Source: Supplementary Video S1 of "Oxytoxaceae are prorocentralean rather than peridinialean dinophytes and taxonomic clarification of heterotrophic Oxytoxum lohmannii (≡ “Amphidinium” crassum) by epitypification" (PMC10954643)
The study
The authors isolated single-celled plankton matching the species described in 1908 as Amphidinium crassum from Kiel Fjord (Baltic Sea), grew clonal cultures, and examined their form, behaviour, surface and ribosomal RNA sequences to clarify what the species is. Cultures were kept at 15 °C and given the cryptophyte alga Rhodomonas salina.

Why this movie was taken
It is part of the basic description of the living cells. It is colour light microscopy of living material; the methods mention differential interference contrast optics and a full-HD camera. No dye or fluorescent marker is mentioned for living cells, so colours should be natural. The paper describes a smaller upper part (episome), a groove (cingulum) and a larger lower part (hyposome); cells were about 20–35 µm long. The file appears to be edited from several clips: it opens with one enlarged cell on the left and black on the right, and ends with a wider view with a 20 µm scale bar. Many frames are repeats. The strain shown (probably K-AC-E10), frame interval and playback speed are not stated.

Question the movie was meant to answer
What do the living cells look like, how do they move, and what, if anything, happens when they meet the alga?

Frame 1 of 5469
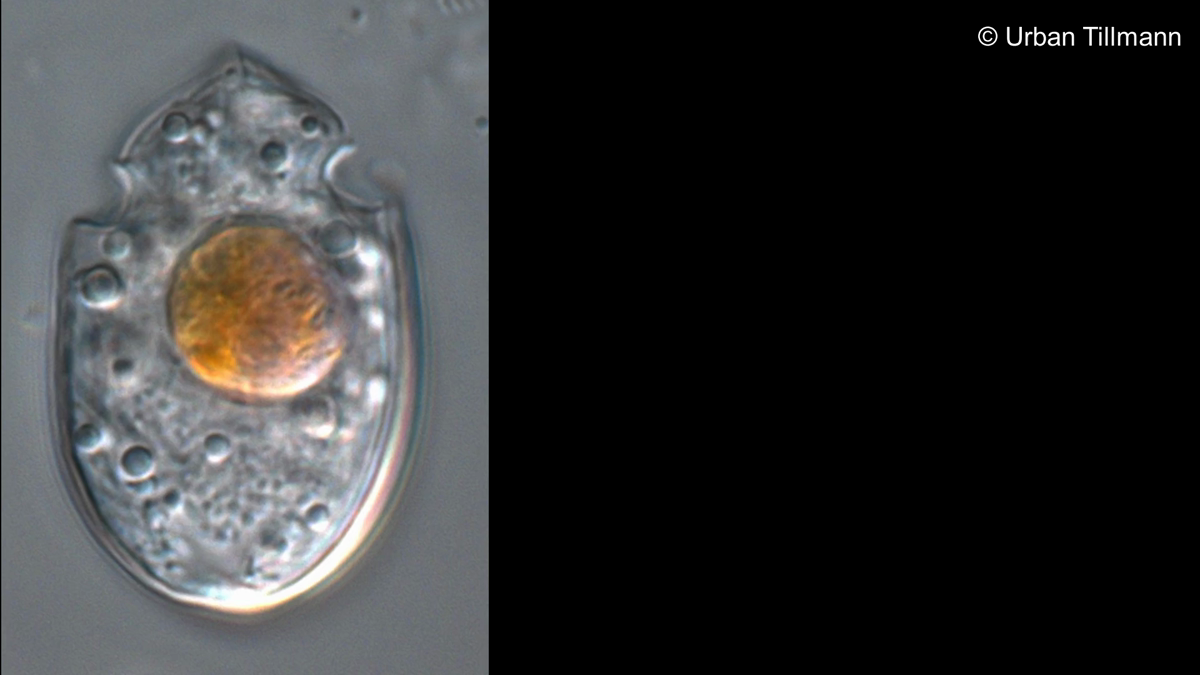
This is a single free-living dinoflagellate that appears to live by eating. Its cytoplasm is clear, with no chloroplasts visible around the periphery, and the only strong pigment sits in one large, sharply bounded sphere in the upper hyposome. That sphere is most likely a food vacuole holding cryptophyte material: *Rhodomonas* carries phycoerythrin and chlorophylls, and the uneven, lumpy content suits prey being packed or digested. A retained plastid is a less likely alternative that one image cannot exclude.

The small, pointed episome is set off from the larger, rounded hyposome by the cingulum, seen in profile as a notch on each side. In dinoflagellates generally, a transverse flagellum beating in this groove drives and spins the cell, while a longitudinal flagellum trails and helps steer; neither is resolved here. The smooth, refractile globules in both parts are probably lipid or other reserves, which would fit a well-fed cell. The nucleus cannot be identified with confidence.

The cell looks intact, with a smooth outline and no prey attached. Its meal came earlier, so how it was taken remains open: other dinoflagellates engulf prey whole or suck out its contents through a peduncle. The following clips can test how these cells swim, find and handle the alga.

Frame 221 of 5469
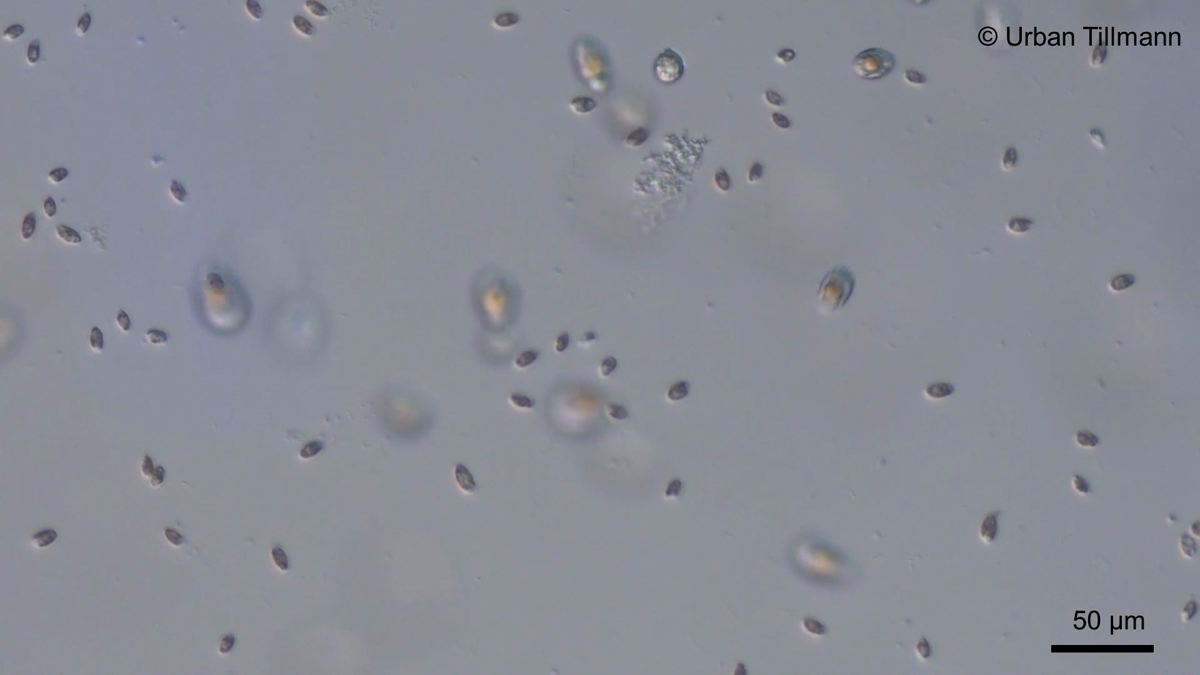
The dinoflagellates are swimming freely among *Rhodomonas* cells that mostly stay where they are. From one sampled moment to the next, the small dark algae keep their places, while the larger cells appear, leave or drift out of focus. The predators therefore range through the water above algae that have probably settled; swimming speed and path cannot be judged from this sampling.

Many dinoflagellates carry one golden to reddish body, but others look nearly colourless. This variation favours a food vacuole that fills and empties over a fixed plastid, and the darker bodies may be fresher meals.

Before the view moves closer, several dinoflagellates gather at one spot, growing from a few to about eight before the group shifts to the edge of view. In several views episomes point toward the middle, where a pale dinoflagellate lies but no alga. They may be drawn by chemicals leaking from a damaged or feeding cell, though the target is unclear. No capture is visible: the alga lying over a blurred cell is probably at another depth.

The title names *Oxytoxum lohmannii*, strain K-AC-01, not K-AC-E10.

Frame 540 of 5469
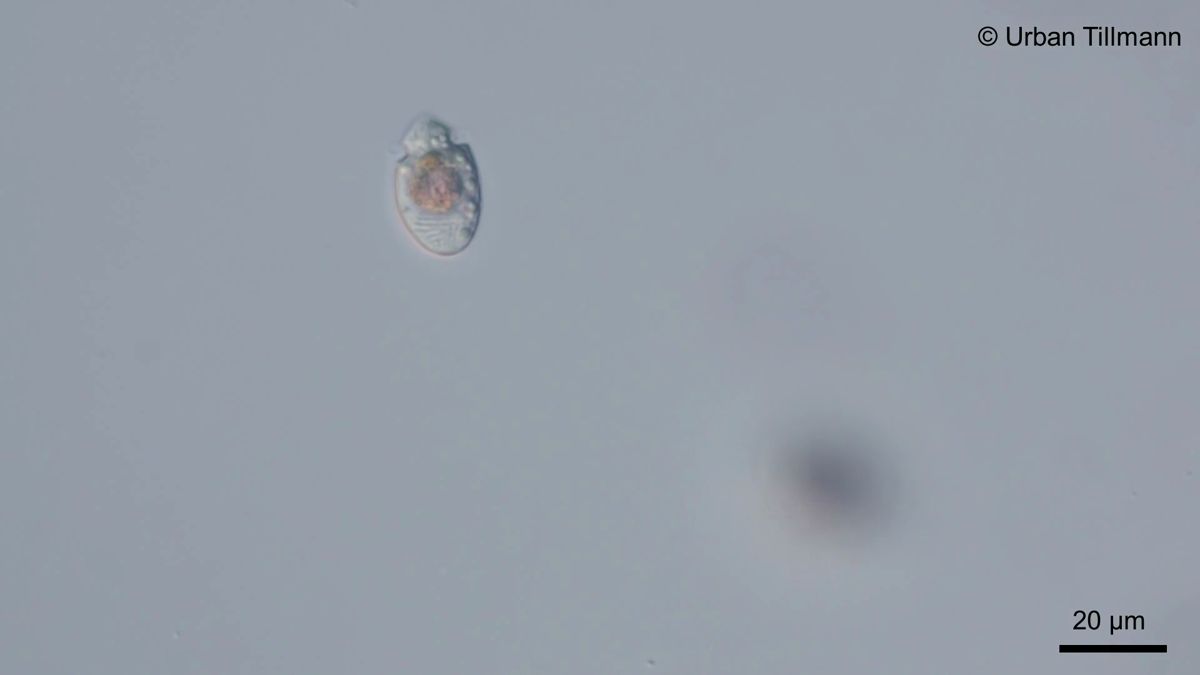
The dinoflagellates are still cruising and now come right up to single algae, but no feeding is shown. Before the view moves closer, one brings its episome against a *Rhodomonas* cell and another overlaps a second alga. Both algae stay where they had been, so these may be inspections or chance passes rather than captures.

In the close views, cells show their sides or rounded ends and pass in and out of focus, as expected of free swimmers that turn and change depth. These may be different individuals in separate clips, so no single path can be followed.

The sharp cell, about 25 µm long, holds reddish material with a golden cap in its upper hyposome, perhaps prey at different stages of digestion. Fine, curved parallel lines cross its lower hyposome. These are probably condensed chromosomes in the nucleus, since dinoflagellate chromosomes typically stay condensed between divisions; surface striation is the alternative. This gives a likely site for the nucleus that the opening cell did not reveal.

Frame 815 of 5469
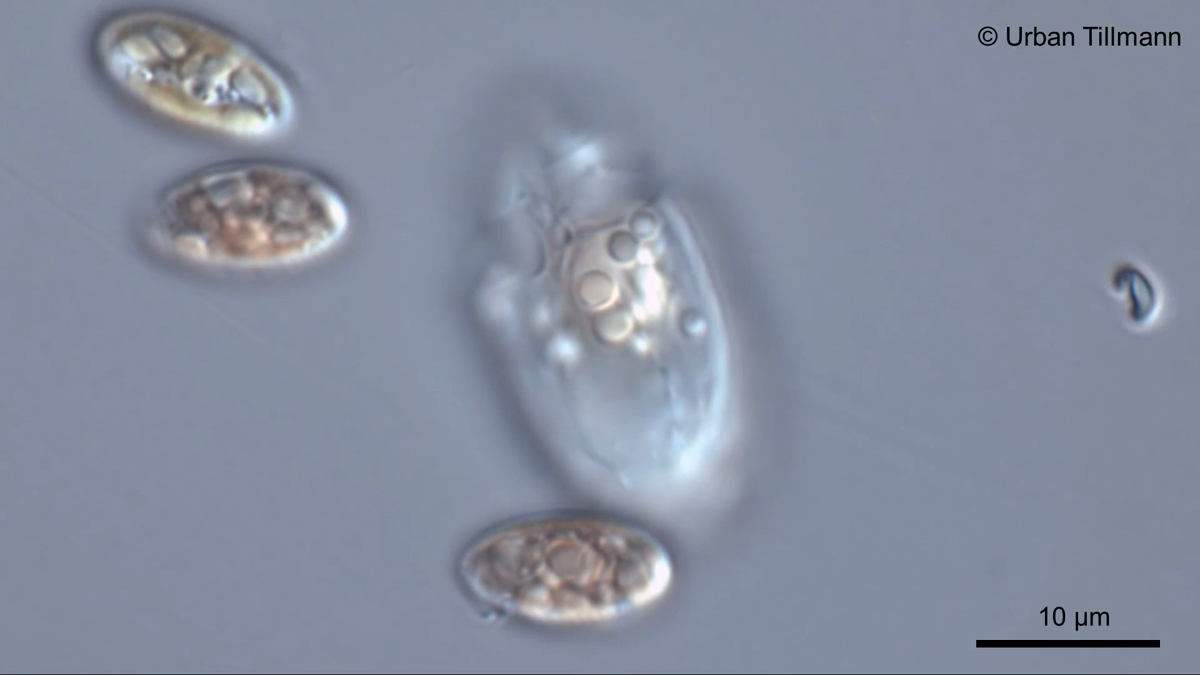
These dinoflagellates appear to be at different points in digesting their meals. Swimmers in the wider view carry a dense reddish body, whereas the paler cell or cells seen closer up, about 30 µm long, keep only a golden fleck on a smooth sphere about 5 µm across, surrounded by many clear globules. The fleck is probably what remains once cryptophyte pigment breaks down, and the globules may be reserves built from the meal, though separate clips cannot show one becoming the other.

The last view sets predator beside prey. The *Rhodomonas* cells are about 11 µm long, half the dinoflagellate's length, and two match the red-brown of the dark bodies, which strengthens the food-vacuole reading. A body about 10 µm across could hold the contents of one or more algae.

This dinoflagellate shows no distinct coloured body at the one depth in focus, so a meal lying deeper cannot be excluded. One alga lies intact near its rear end, with no visible feeding tube or engulfment. Proximity alone does not show an attack.

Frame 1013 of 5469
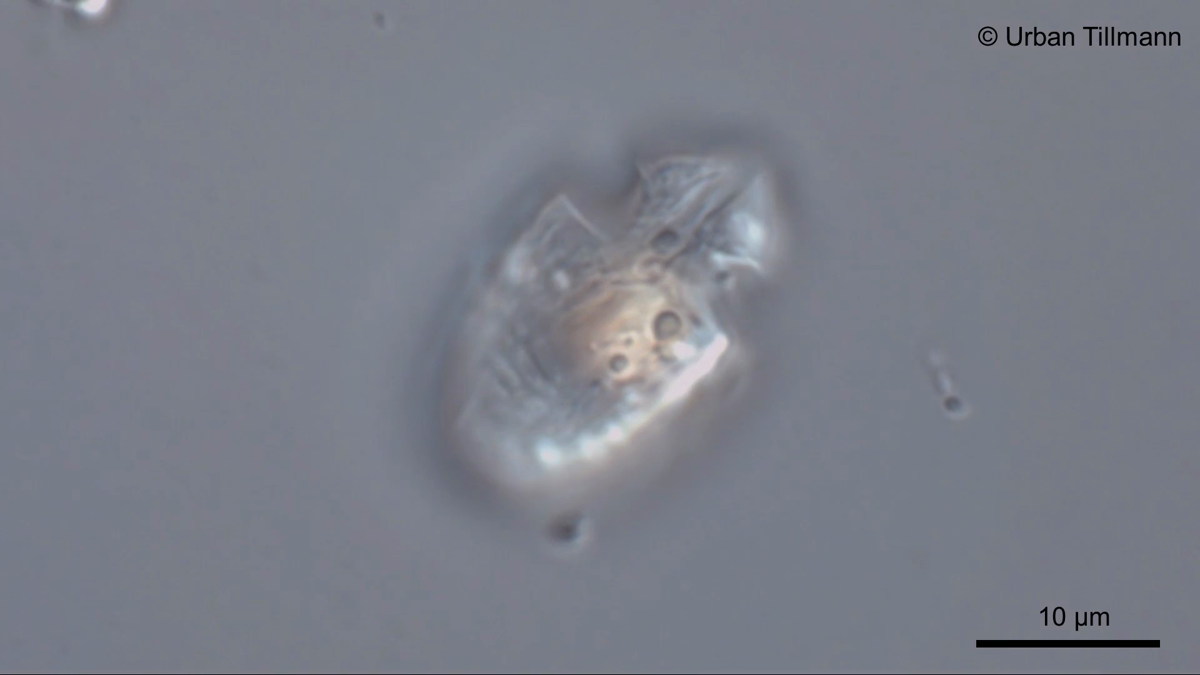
The dinoflagellate beside the three algae stays put while focus passes through it, so its changing look is depth, not behaviour. Deeper inside lies a rounded golden body about 8 µm across, flanked by clear globules. The cell therefore holds a meal, probably well digested.

Below that body, short, worm-like strands pack the lower hyposome, looking more like bumps at the next depth. They lie inside the cell and are absent at the surface focus, which favours condensed chromosomes in a large posterior nucleus over surface striation.

The episome shows fine lines converging toward its tip. In the last cell, from a separate clip, the cingulum has sharp, angular margins. Both suggest a stiff wall of thin plates, as expected for *Oxytoxum* but not for a naked *Amphidinium*.

The alga at the rear remains whole, so there is still no sign of feeding.

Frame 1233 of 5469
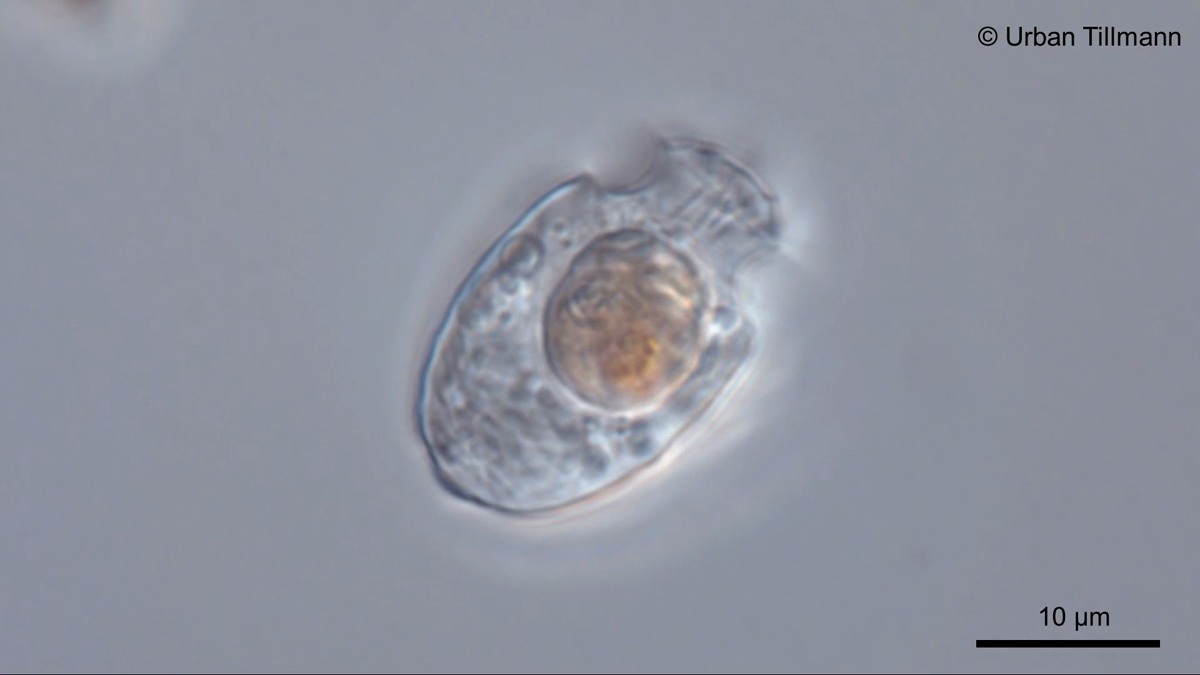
This dinoflagellate is holding a large meal while staying almost still. As focus passes through it, a pale golden blush resolves into a sharply bounded vacuole about 9–10 µm across, so its apparent filling is depth, not feeding. The contents are folded and lumpy, with orange pigment concentrated at one side, as expected if cryptophyte material is breaking down unevenly. My earlier ranking of digestion stages by paleness is therefore less secure, because one cell can look pale or richly pigmented depending on focus.

Clear globules, probably reserves, line the cell edge and also lie within the episome. The worm-like strands persist through several depths behind the vacuole, strengthening the case for chromosomes in a bulky posterior nucleus. Fine episome lines appear above and again below the globules, suggesting that they mark both faces of the wall.

A clear, thin-rimmed circle about 2–2.5 µm wide sits in the cingulum through several neighbouring depths. Similar circles lay in the cingulum of earlier cells, so this is more likely a loop of the transverse flagellum seen in section than a passing bleb; no feeding tube or prey is seen.

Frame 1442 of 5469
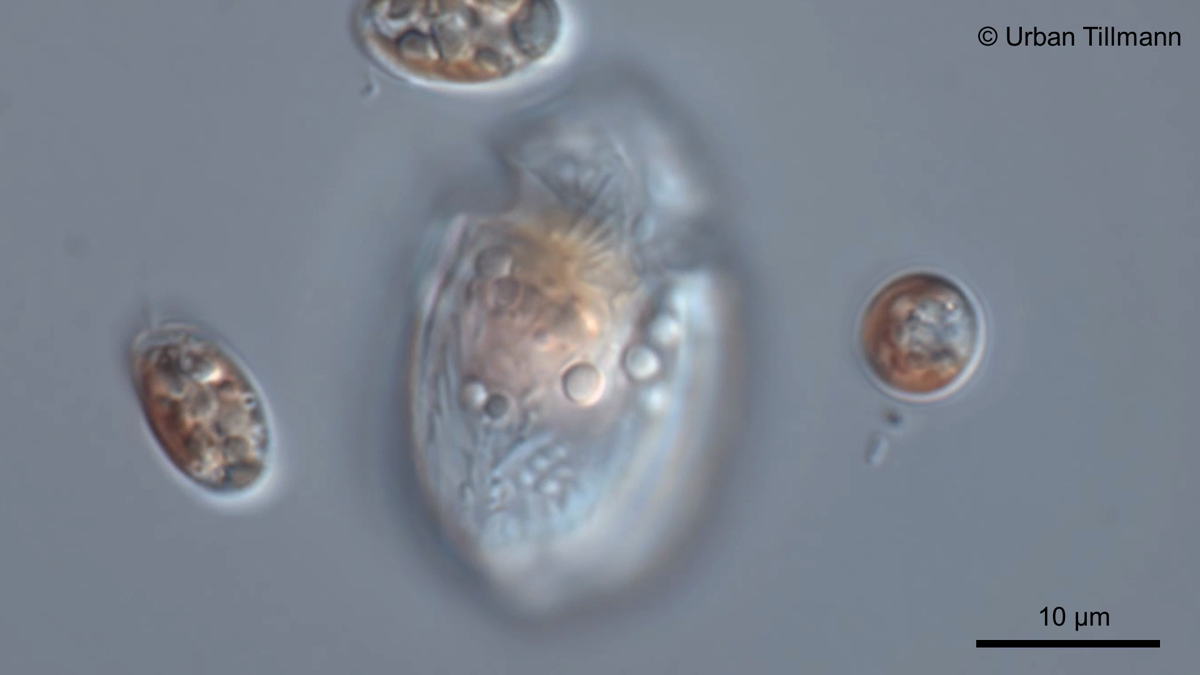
This dinoflagellate, from another clip, holds a bulky meal and stays still while focus moves from its interior to one face and partly back; the changes are depth, not feeding. At mid-depth, the reddish vacuole and its golden cap span about 12–13 µm, suggesting two compartments or stages of digestion. Globules cluster around it, probably reserves.

Behind the vacuole, small bumps lie beside parallel strands, as expected of condensed chromosomes seen end-on and lengthwise. Nearer the surface, however, straight rods extend along the flank and over the vacuole. These could be trichocysts or mitochondria, so not every strand I noted need be a chromosome. A fan of fine lines in front of the vacuole is unidentified.

At the surface, the hyposome's front rim has sharp corners, supporting a plated wall. A line running back from one corner may be the sulcus margin, where dinoflagellates house the longitudinal flagellum.

The three algae stay intact and separate, full of refractile granules, probably starch.

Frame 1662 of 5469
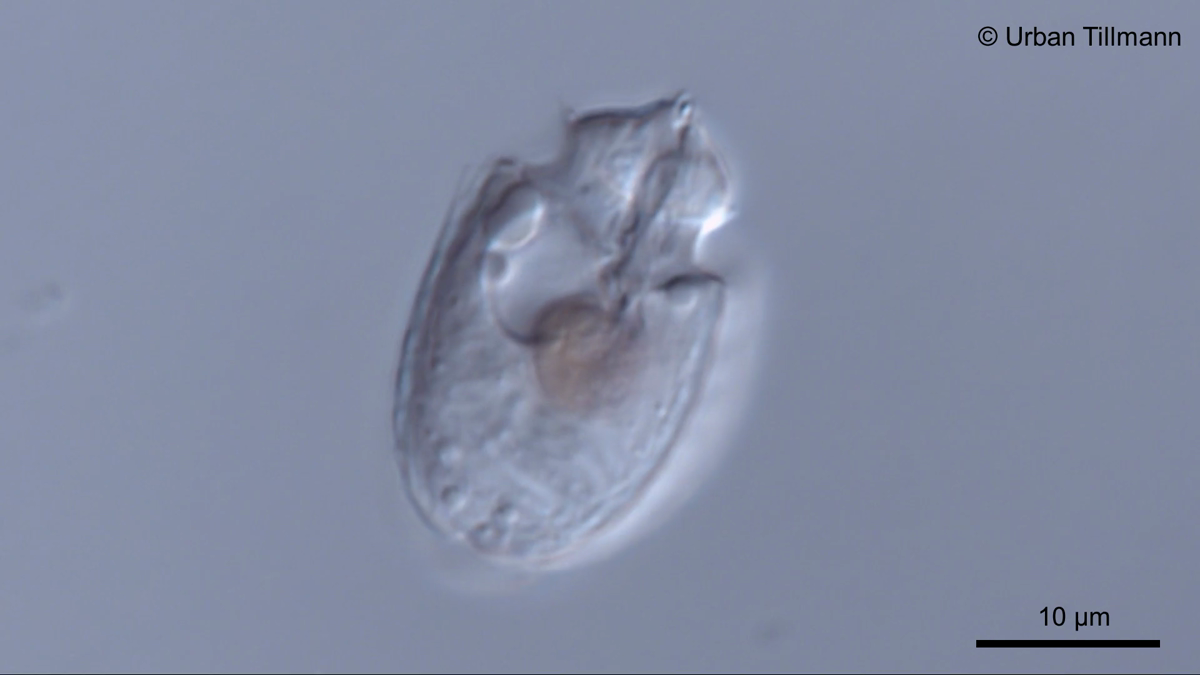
This dinoflagellate, another individual, holds a modest meal and stays still while focus passes through it. Its brownish food vacuole, about 6–7 µm across, looks the same each time that depth returns, so no feeding or digestion is visible.

In front of the vacuole lies a clear, rounded chamber of similar size, abutting the place where the cingulum meets a line running back from the episome. That line is probably the sulcus, with the flagellar pores nearby. The chamber may therefore be a pusule, the fluid-filled sac that in many dinoflagellates opens near these pores and may help regulate water. An empty digestive vacuole is possible; it neither collapses nor swells at matching depths.

Near the opposite face, parallel lines run lengthwise over the hyposome. Together with the earlier rods, these weaken my first assignment of curved parallel lines to chromosomes: some are probably surface ridges or structures just beneath. The short strands behind the vacuole at mid-depth still suit a posterior nucleus.

The doubled outline along one flank suggests a wall distinct from the cytoplasm.

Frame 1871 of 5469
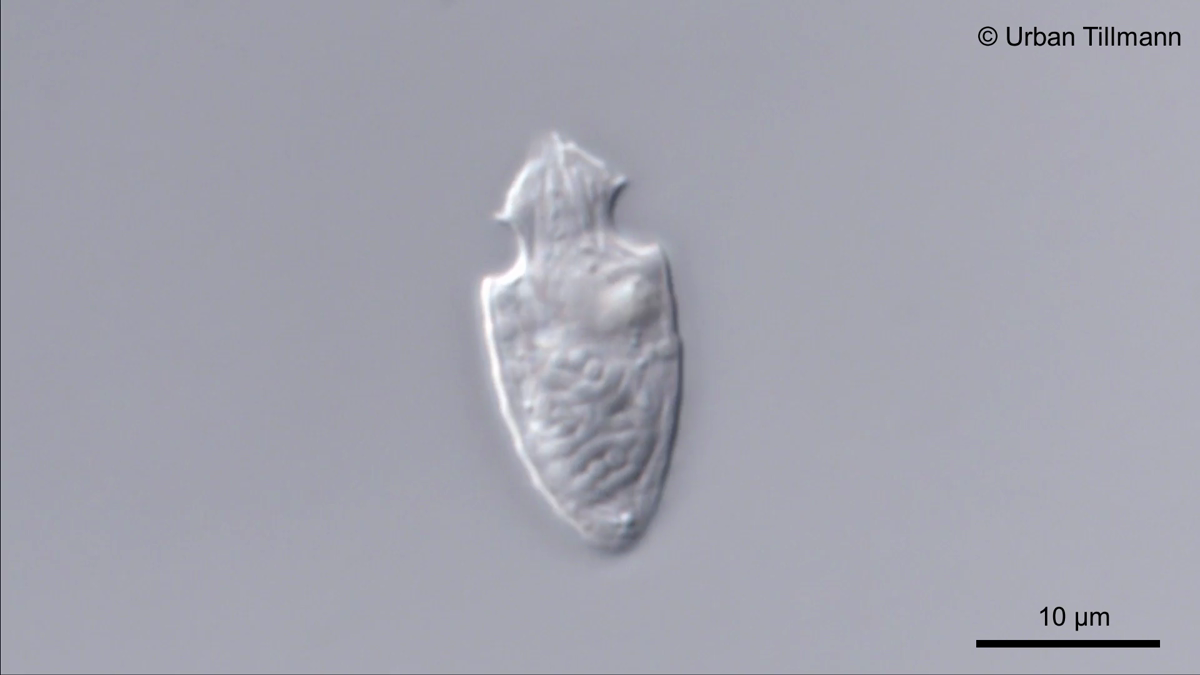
This dinoflagellate, another individual, appears to have no meal left. No pigmented body appears at any depth as focus passes from face to face and back, which is stronger evidence than one pale view and argues against a permanent coloured plastid. What remains is a smooth, colourless sphere about 3 µm across, probably a lipid reserve. The cell is also slim, about 11 µm wide against roughly 16 µm for the previous one. Hunger could explain that, as could recent division or a different viewing side.

With no vacuole in the way, worm-like strands about 1 µm thick fill a rounded mass behind the sphere through most of the cell's depth. They lie as stacked bars near one face and as winding cords deeper in, which restores some confidence that parallel strands can be chromosomes.

One face carries a narrow channel running from the episome into a hooked end in the hyposome, probably the sulcus and so the ventral side. The opposite face has an uninterrupted cingulum. Pointed episome rims overhang this groove, probably sheltering the transverse flagellum.

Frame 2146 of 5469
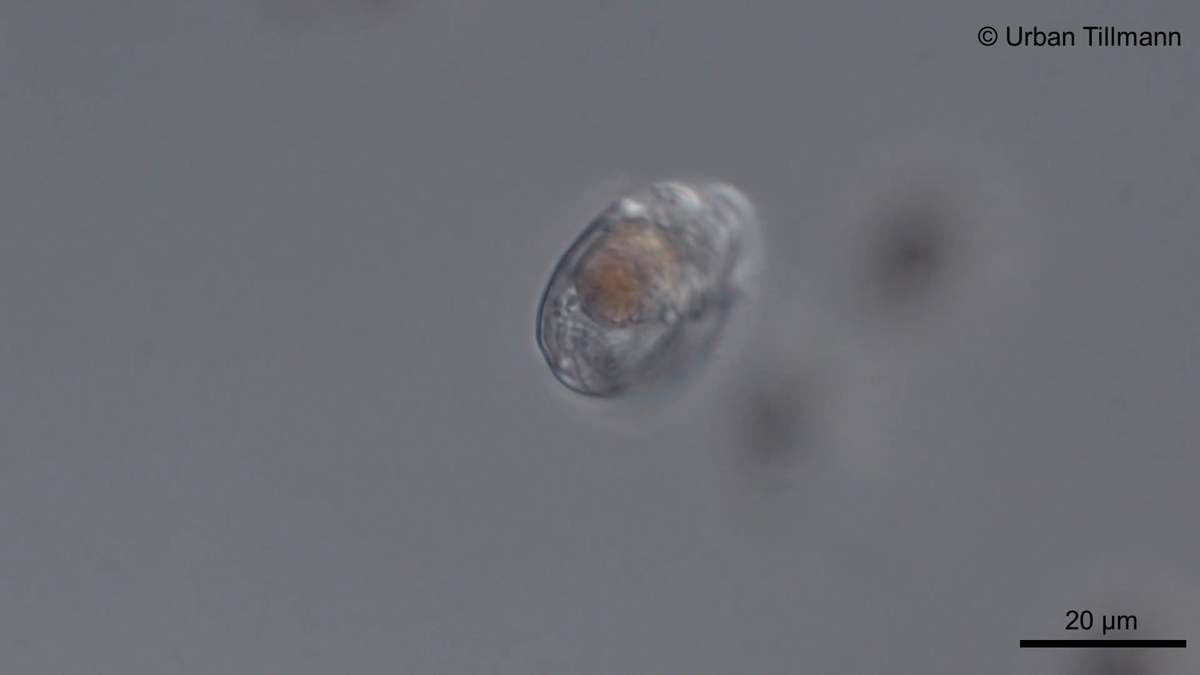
These dinoflagellates divide while still swimming, and share the meal unequally. The movie heads this series "cell division", and an arrow picks out one cell; a closer view then follows a two-lobed pair that turns and travels about 50 µm past stationary algae. A deep cleft separates the lobes, which in one view lie side by side like two cells. All of the reddish vacuole, about 15–17 µm across, sits in one lobe. Many dinoflagellates divide while motile, and a vacuole too bulky to cut would pass to one daughter. The heading makes fusing gametes, which could look alike, an unlikely reading. The pair's changing outline reflects turning, so no progress of the furrow can be claimed.

Unequal inheritance offers a better explanation for the slim, empty cell than the hunger I put first: it may simply have been the daughter that received no meal.

In the last clip, a cell with a vacuole about 13 µm across has a blurred part beside it, perhaps its partner at another depth.

